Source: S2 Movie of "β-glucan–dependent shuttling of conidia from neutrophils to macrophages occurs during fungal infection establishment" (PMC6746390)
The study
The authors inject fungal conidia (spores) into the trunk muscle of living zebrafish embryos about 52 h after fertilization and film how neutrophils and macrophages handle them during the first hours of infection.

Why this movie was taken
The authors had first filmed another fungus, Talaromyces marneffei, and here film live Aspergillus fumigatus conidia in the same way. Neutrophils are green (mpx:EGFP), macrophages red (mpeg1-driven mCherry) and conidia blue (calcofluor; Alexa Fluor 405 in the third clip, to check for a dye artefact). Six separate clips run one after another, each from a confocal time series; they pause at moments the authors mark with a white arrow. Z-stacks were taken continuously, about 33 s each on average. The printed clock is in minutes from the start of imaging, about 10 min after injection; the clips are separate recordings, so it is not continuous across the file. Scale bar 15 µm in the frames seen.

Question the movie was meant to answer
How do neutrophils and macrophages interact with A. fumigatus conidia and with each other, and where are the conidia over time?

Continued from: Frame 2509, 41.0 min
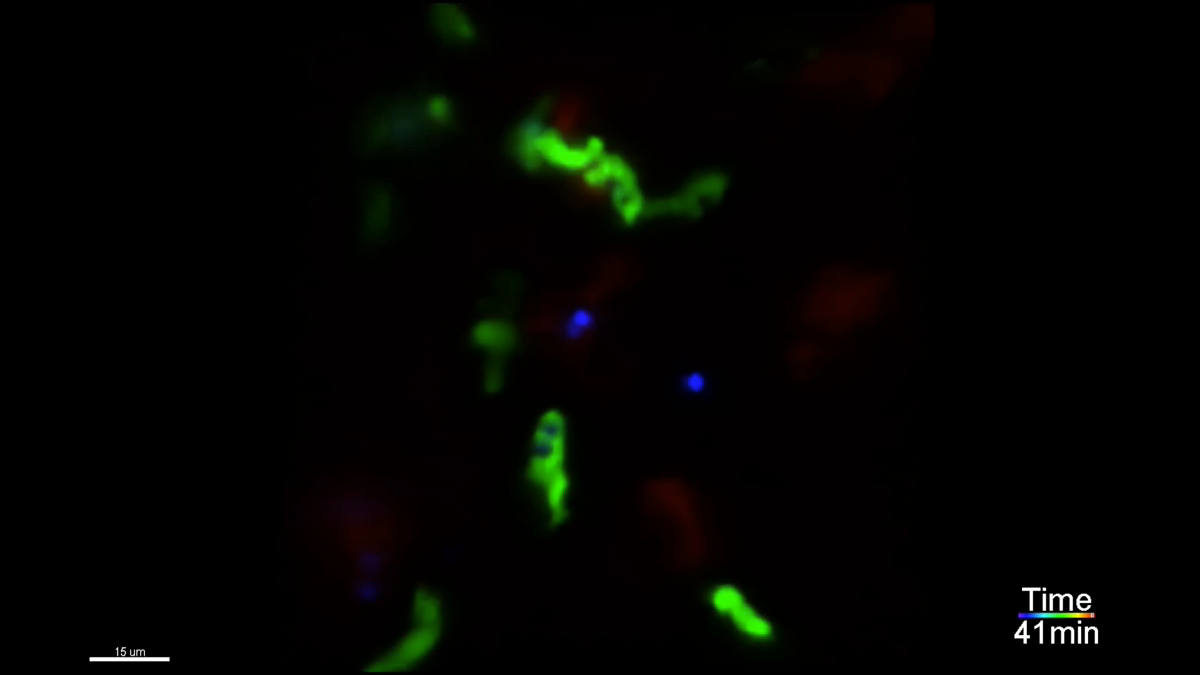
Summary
Neutrophils and macrophages share *Aspergillus* conidia early in muscle infection, and a spore's first host need not be its last. Neutrophils crawl quickly, sampling neighbours and carrying spores; macrophages receive some of these and keep them while followed. In clip 1, a spore within a neutrophil at 28 min is with a macrophage by 36–40 min and still there at 60 min. In clip 2, a macrophage takes one spore from a neutrophil that held two (27–33 min) and keeps it to 39 min, while the donor carries the other about 30 µm off. In clip 3, an Alexa Fluor 405-labelled spore passes at 11–14 min, and the same macrophage probably takes a second from another neutrophil at 9–11 min; both stay until 28 min. In clip 4 a macrophage process collects a spore from a departing neutrophil's thin rear (6–7 min). Clip 5 contains two handovers, at about 16–18 and 27–28 min, probably to different macrophages. In clip 6, a neutrophil releases two spores in succession at 32–37 min, probably to one dim macrophage. Where donors could be followed, they stayed intact and motile. In the authors' efferocytosis example, by contrast, a rounded neutrophil is enclosed whole and its mpx:EGFP fades around the beads, so the evidence here favours release by living cells.

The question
The movie answers much of this. It shows well that conidia can move from living neutrophils to macrophages at direct contact: clip 1 at 28–43 min, clip 2 at 27–39 min, clip 3 at 10–14 min, clip 4 at 3–12 min and clip 5 at 25–28 min are the strongest sequences. Clip 3 argues against a calcofluor artefact. I saw no stable transfer from macrophage to neutrophil, although in clip 4 a spore that had overlapped a macrophage was shifted by a passing neutrophil and left without a host. Many contacts produce no exchange, and some neutrophils keep their spores, so at the ends of most clips conidia remain divided between both cell types, with a few lacking a visible host. The second spores in clips 3 and 5 are less certain in donor, and clip 6 in recipient. Selected clips cannot give frequency, mechanism, spore viability or benefit to the fish.

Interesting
First, several donors release spores from a trailing end, sometimes through a thin process (clip 3, 11–13 min; clip 4, 5–7 min; clip 5, 13 and 27 min). The macrophage may pull the spore free, or the neutrophil's rear may expel it. I am fairly sure of the geometry; faster imaging with membrane and actin reporters would test the cause.

Second, heavily loaded, rounded neutrophils keep their cargo despite macrophage contact in clips 3 and 4, and another keeps its load throughout clip 5. Large or clumped cargo may resist release, or these cells may be less motile or stressed. Retention is clear, its cause is not; injecting single versus clumped conidia with a death reporter would help.

Third, a neutrophil may give up only part of its load. In clip 2 one spore goes and one stays; in clip 6 two spores leave the same tip a few minutes apart, stretch about 4 µm apart and close up again (32–41 min), while another cell keeps two in separate spaces. Release may act on single phagosomes, with the clip 6 pair adhering or linked by membrane. My confidence is low; a phagosome-membrane marker and electron microscopy could distinguish these.

